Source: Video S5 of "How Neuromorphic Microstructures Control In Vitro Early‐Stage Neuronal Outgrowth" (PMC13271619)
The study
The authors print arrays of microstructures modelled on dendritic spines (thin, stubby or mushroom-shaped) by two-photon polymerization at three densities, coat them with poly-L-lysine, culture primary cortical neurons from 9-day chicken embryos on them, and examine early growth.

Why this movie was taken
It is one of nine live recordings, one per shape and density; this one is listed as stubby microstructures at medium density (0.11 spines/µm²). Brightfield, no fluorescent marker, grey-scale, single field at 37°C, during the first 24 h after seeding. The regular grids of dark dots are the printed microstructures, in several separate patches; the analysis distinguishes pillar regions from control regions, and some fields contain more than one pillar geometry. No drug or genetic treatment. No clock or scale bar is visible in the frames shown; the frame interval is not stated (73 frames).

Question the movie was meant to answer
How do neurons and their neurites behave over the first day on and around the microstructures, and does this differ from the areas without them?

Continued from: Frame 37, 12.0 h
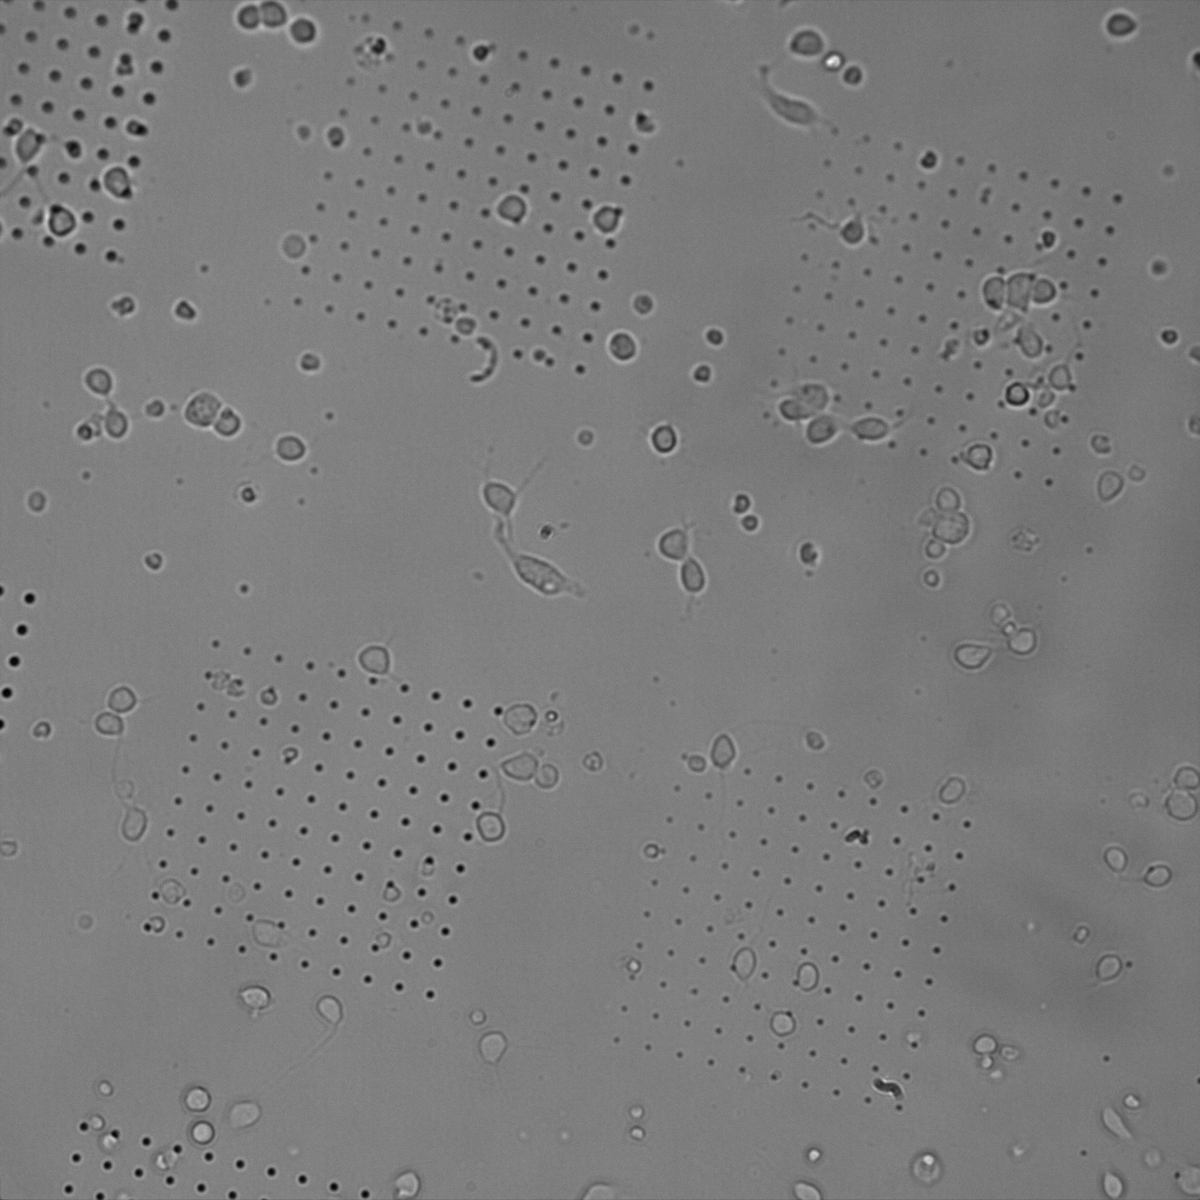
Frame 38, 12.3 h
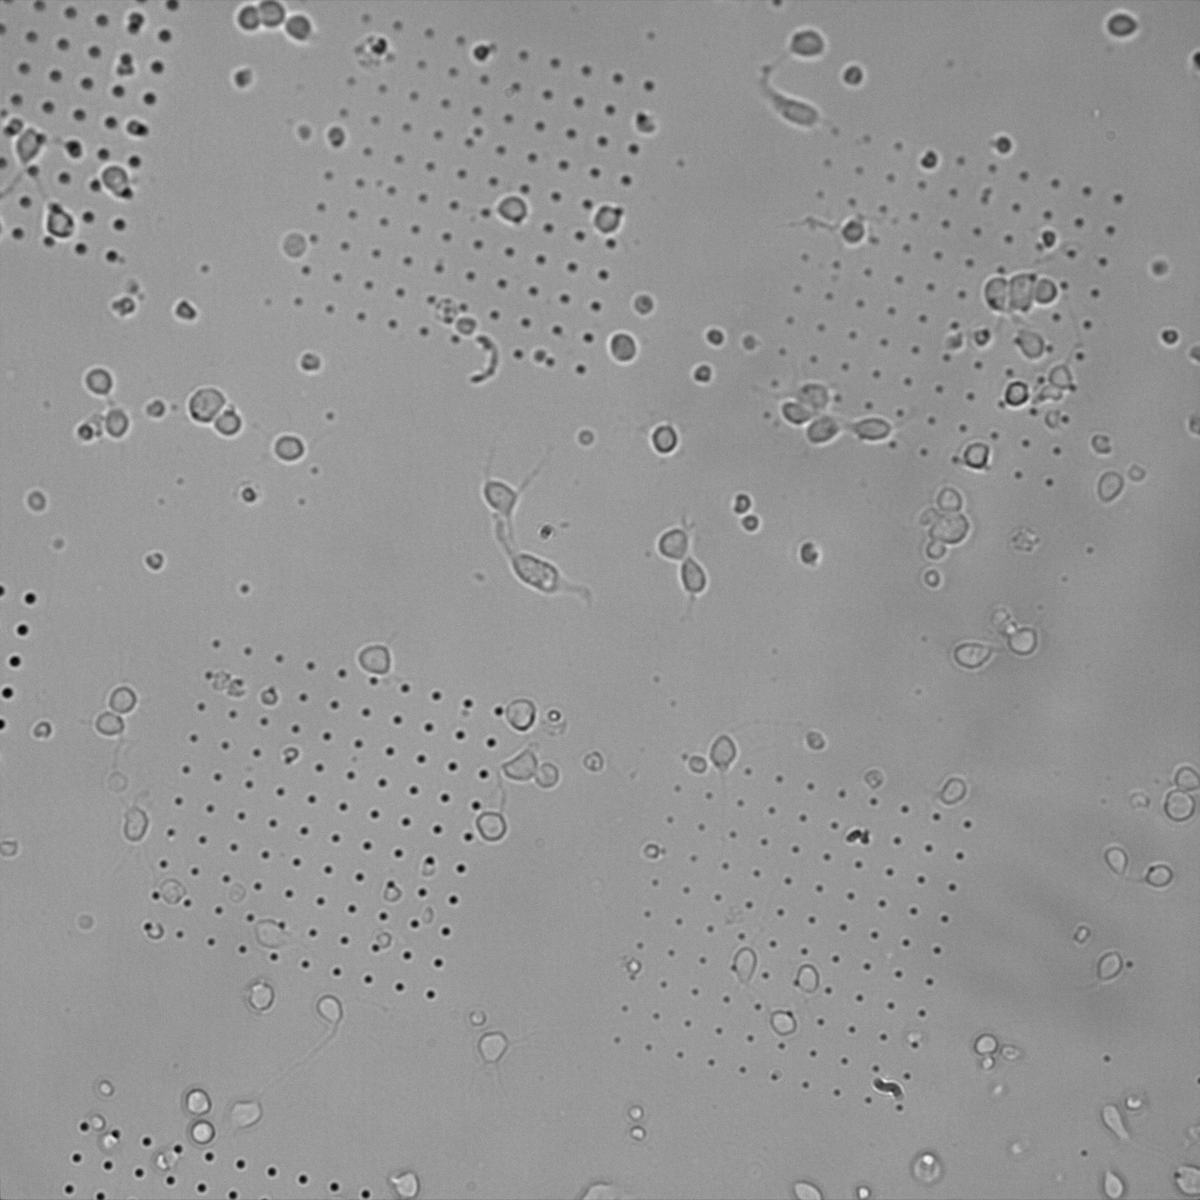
Neurons are extending and retracting neurites within the same interval, and the clearest gain is in a long neurite on flat substrate. Below the lower left array, the neurite's distal stretch, faintly traceable from the first hours toward the teardrop-shaped soma below, now shows as a fine continuous thread to, or almost to, that soma. The change looks like strengthening of an existing path rather than a newly arrived tip, and its thicker base fits a microtubule-supported shaft; actual adhesion is uncertain. The same neuron also shows a faint process on its other side. To the left of that array, the small body is now well clear of its soma and part-way along the neurite to the pair.

In the central pair, the lower neuron's blunt free tip lengthens and hooks while its soma becomes more compact, so the earlier shortening was another pause. Tension along the persistent bridge may help reshape that soma.

Conversely, the irregular cell just below the lower left array rounds up, losing its stub. Beside that array, a linked neuron becomes angular without losing its link, perhaps by local spreading. New bodies appear both within the upper right array and on flat substrate, again showing no clear pillar preference.

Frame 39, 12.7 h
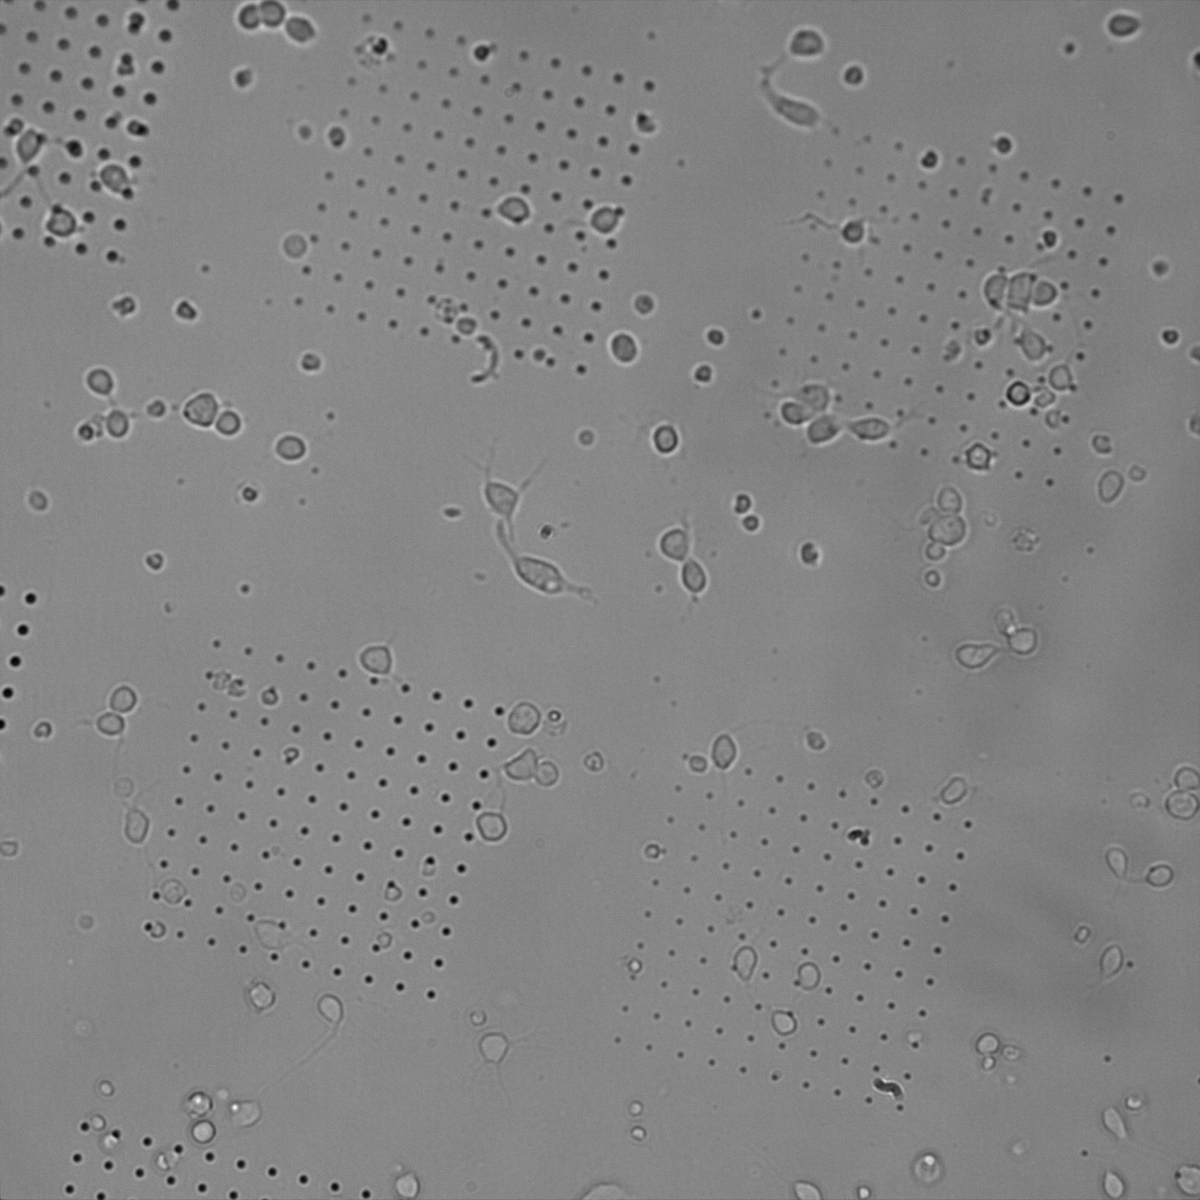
Neurons are remodelling their outlines and sprouting more widely, while most existing links hold. At the lower edge of the upper right array, a rounded neuron becomes star-shaped, with corners facing nearby pillars. This probably reflects actin protrusion and tension between adhesion sites. Pillars could provide those sites, although the cell may simply be spreading on the floor between them. Above it, the trio's short processes toward the soma below become clearer. Inside the upper middle array, a faint thread appears beside the right-hand neuron, pointing toward the next soma.

On flat substrate, the multipolar neuron between the lower arrays adds fine processes around its soma, still without an obvious dominant neurite. In the central bridged pair, the lower neuron's hooked tip straightens and gains a small expanded end, consistent with growth-cone reorganisation.

At far left, the short link between two somata holds, and a nearby soma becomes angular. Below the lower left array, a smooth round cell turns granular with a bright vacuole, possibly early damage. Angular somata on both surfaces leave a pillar effect unproven.

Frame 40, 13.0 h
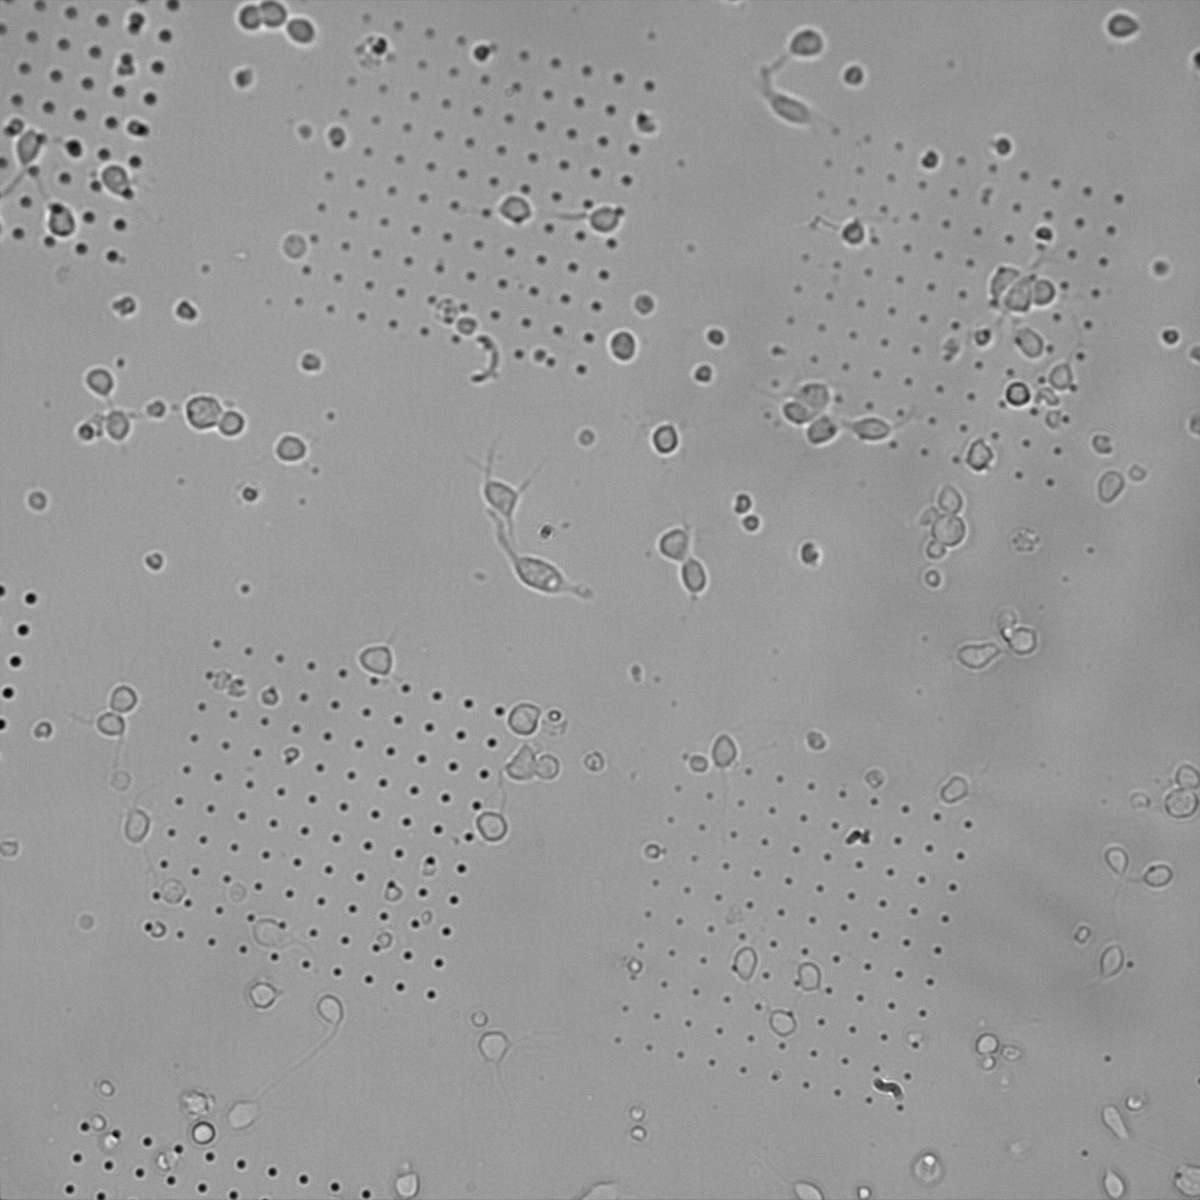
Neurons are extending toward neighbours on both surfaces, while less settled shapes are quickly undone. On flat substrate below the lower left array, the long neurite gains contrast along its whole length to the soma below, which has narrowed to a point along its line; this strengthens the case for contact and perhaps tension. At the lower right, one neuron lengthens its process toward the spindle-shaped cell below, while another keeps its long, thin process to a large granular neighbour.

Inside the upper middle array, the faint thread beside the right-hand neuron becomes a distinct, nearly straight process between pillars, spanning most of the gap to the next soma, while its own soma shifts toward it. It could be guided outgrowth, but the neighbour lies in the same direction, and a captured thread remains possible.

Conversely, the star-shaped cell at the upper right array's lower edge trades its corners for a kite-like outline, so any pillar anchorage was brief. The multipolar neuron shows fewer fine processes. The tapered cell below the upper right array draws nearer to its neighbours; its thread is hard to see mainly because the gap is closing. Among the pillars above, the trio's somata shift and become angular. Below the lower left array, a granular, vacuolated cell breaks into blebs, consistent with lysis.

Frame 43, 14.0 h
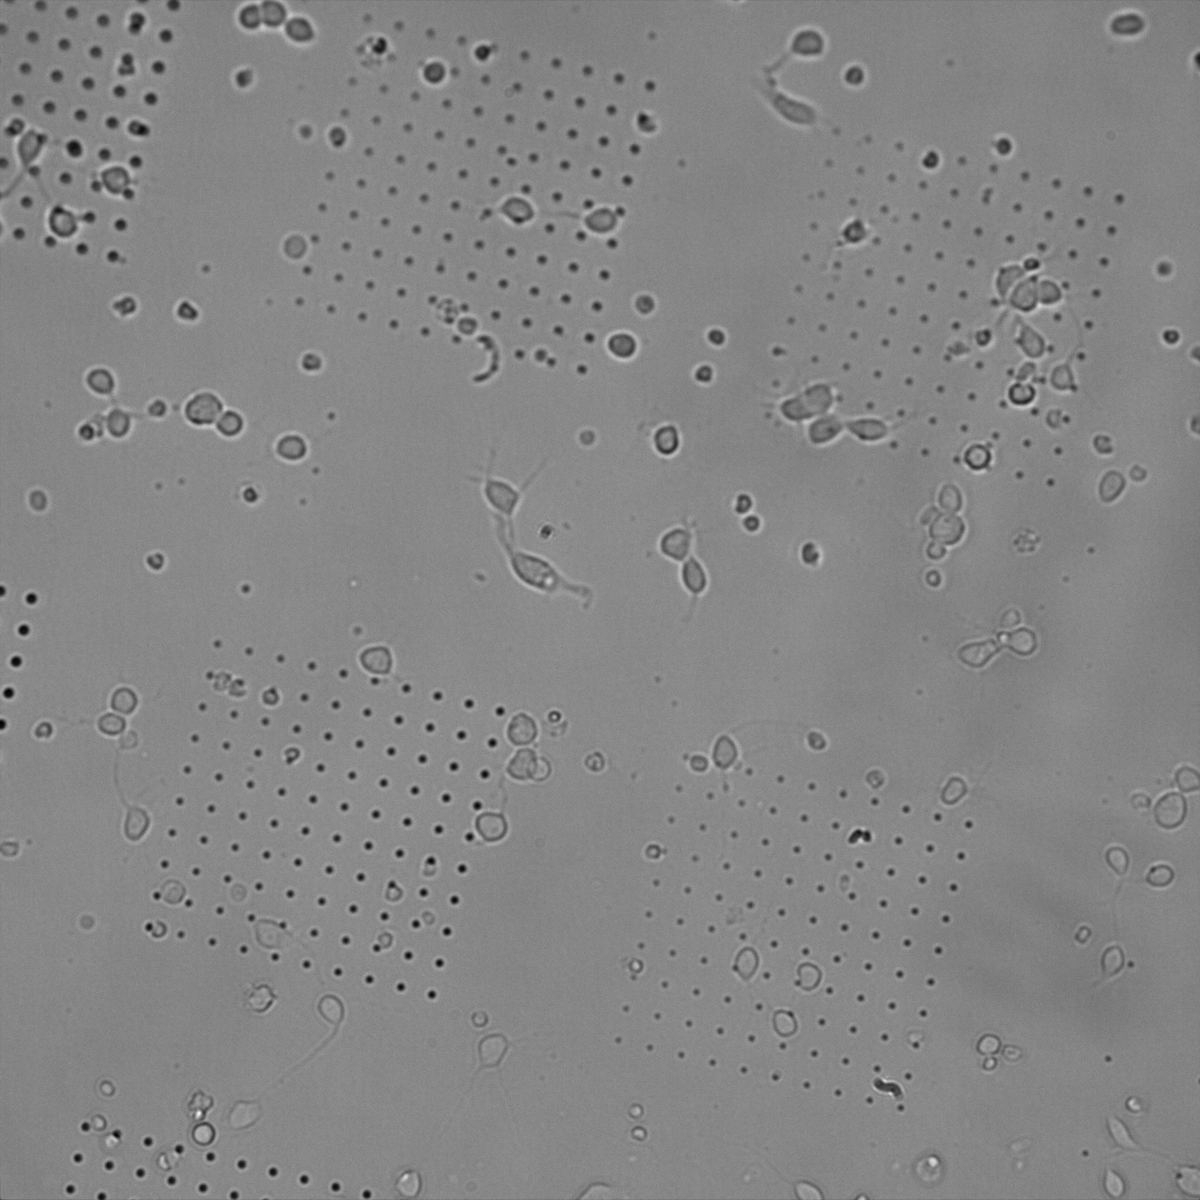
Neurons are converting exploratory processes into close contacts, with somata reshaping along the lines of contact. Inside the upper middle array, the straight process now meets its neighbour, which has changed from round to pointed toward it. That makes a captured thread less likely, but the pull could come from the neighbour rather than pillar guidance. Under the upper right trio, the oval soma again points sharply toward the cluster, and a small body above it reaches the cluster by 13.3–14.0 h.

At the right edge of the lower left array, a rounded neuron that has been shifting toward a linked one comes to rest against it. Flat-area cells do the same. Left of that array, the small body that left its soma some hours ago jumps the rest of the way along the established neurite and lodges against the pair by 13.7 h. Below the upper right array, the tapered cell's tip touches the small body beside its neighbour, closing a gap that had been bridged only by a thread. Above that array, the spindle-shaped cell's tail and a process from the oval cell now meet at a bead. The multipolar neuron re-extends fine processes.

Conversely, the formerly star-shaped cell becomes fully round, and an angular cell below the lower left array turns spiky and granular, possibly from injury.

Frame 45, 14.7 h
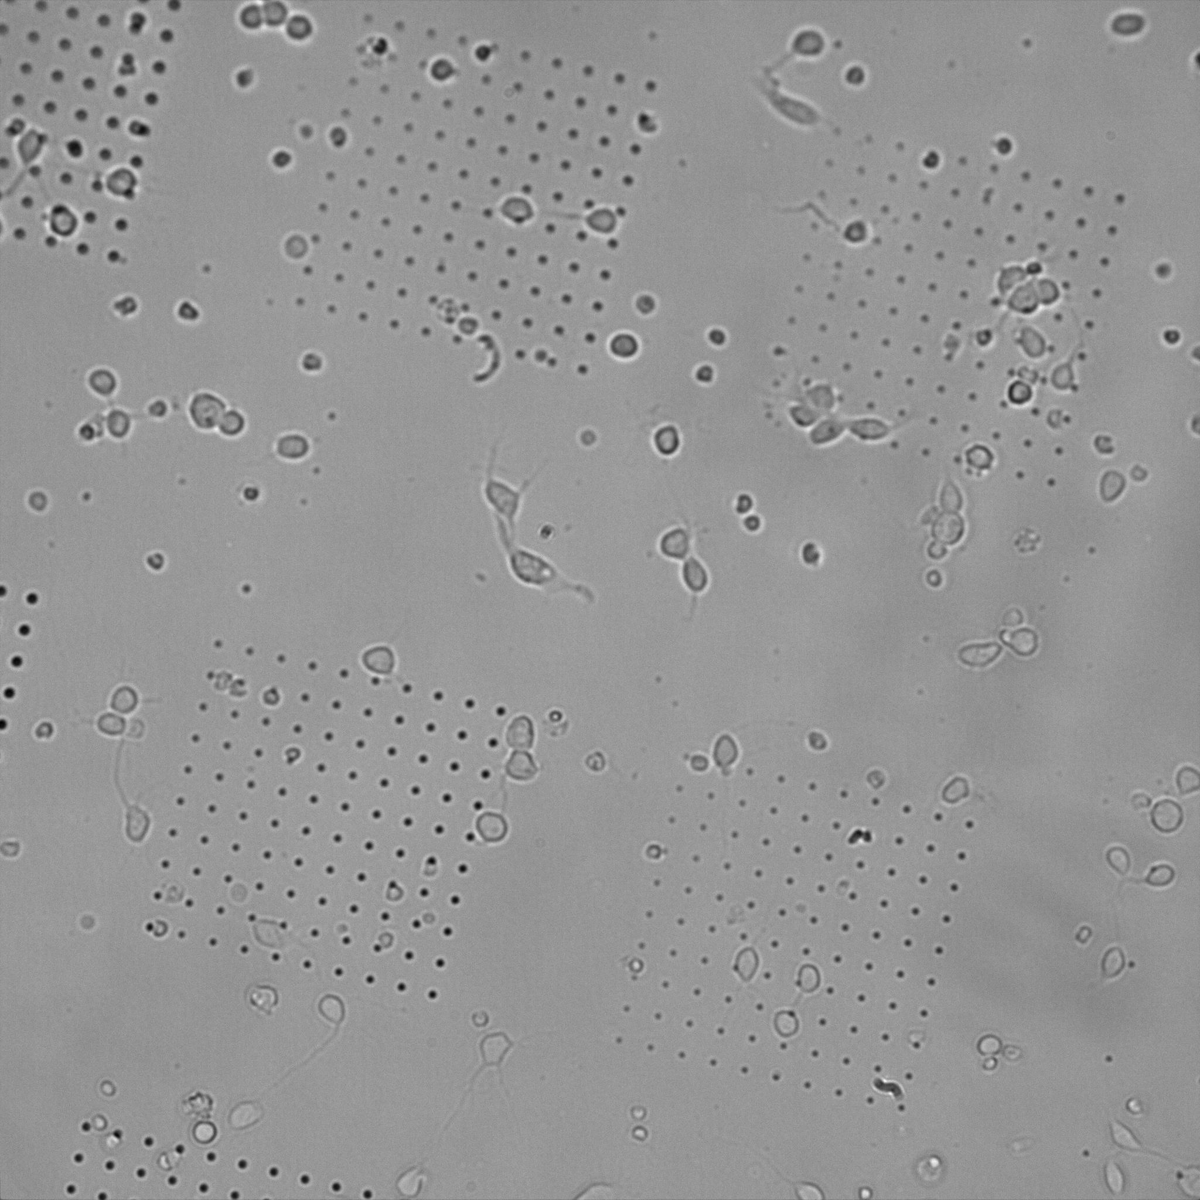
Neurons are adding short and long contacts on both surfaces while changing how they reach their partners. On flat substrate, the multipolar neuron between the lower arrays sends a process down to the soma below it. By 14.7 h that process is nearly straight, its own soma is angular and the lower soma is pointed, consistent with adhesion and tension. At the lower right, a teardrop neuron sharpens into a spindle, its tip close to the process by which its neighbour reaches the granular cell, so contacts may form on shafts as well as somata.

Inside the lower right array, a fine process now clearly joins the rightmost of three somata to the lower one. The oval neuron shows a longer process running past that lower soma, while its older link is faint.

Below the upper right array, the tapered soma is now pressed against its neighbours with no thread between them, having closed the gap. At the right edge of the lower left array, the two touching somata flatten against each other. Within the upper right array, the tailed soma's kinked thread swings to a different side by 14.3 h and then stays, so it was probably loosely anchored; a captured fragment remains possible. Pillars still show no clear advantage.

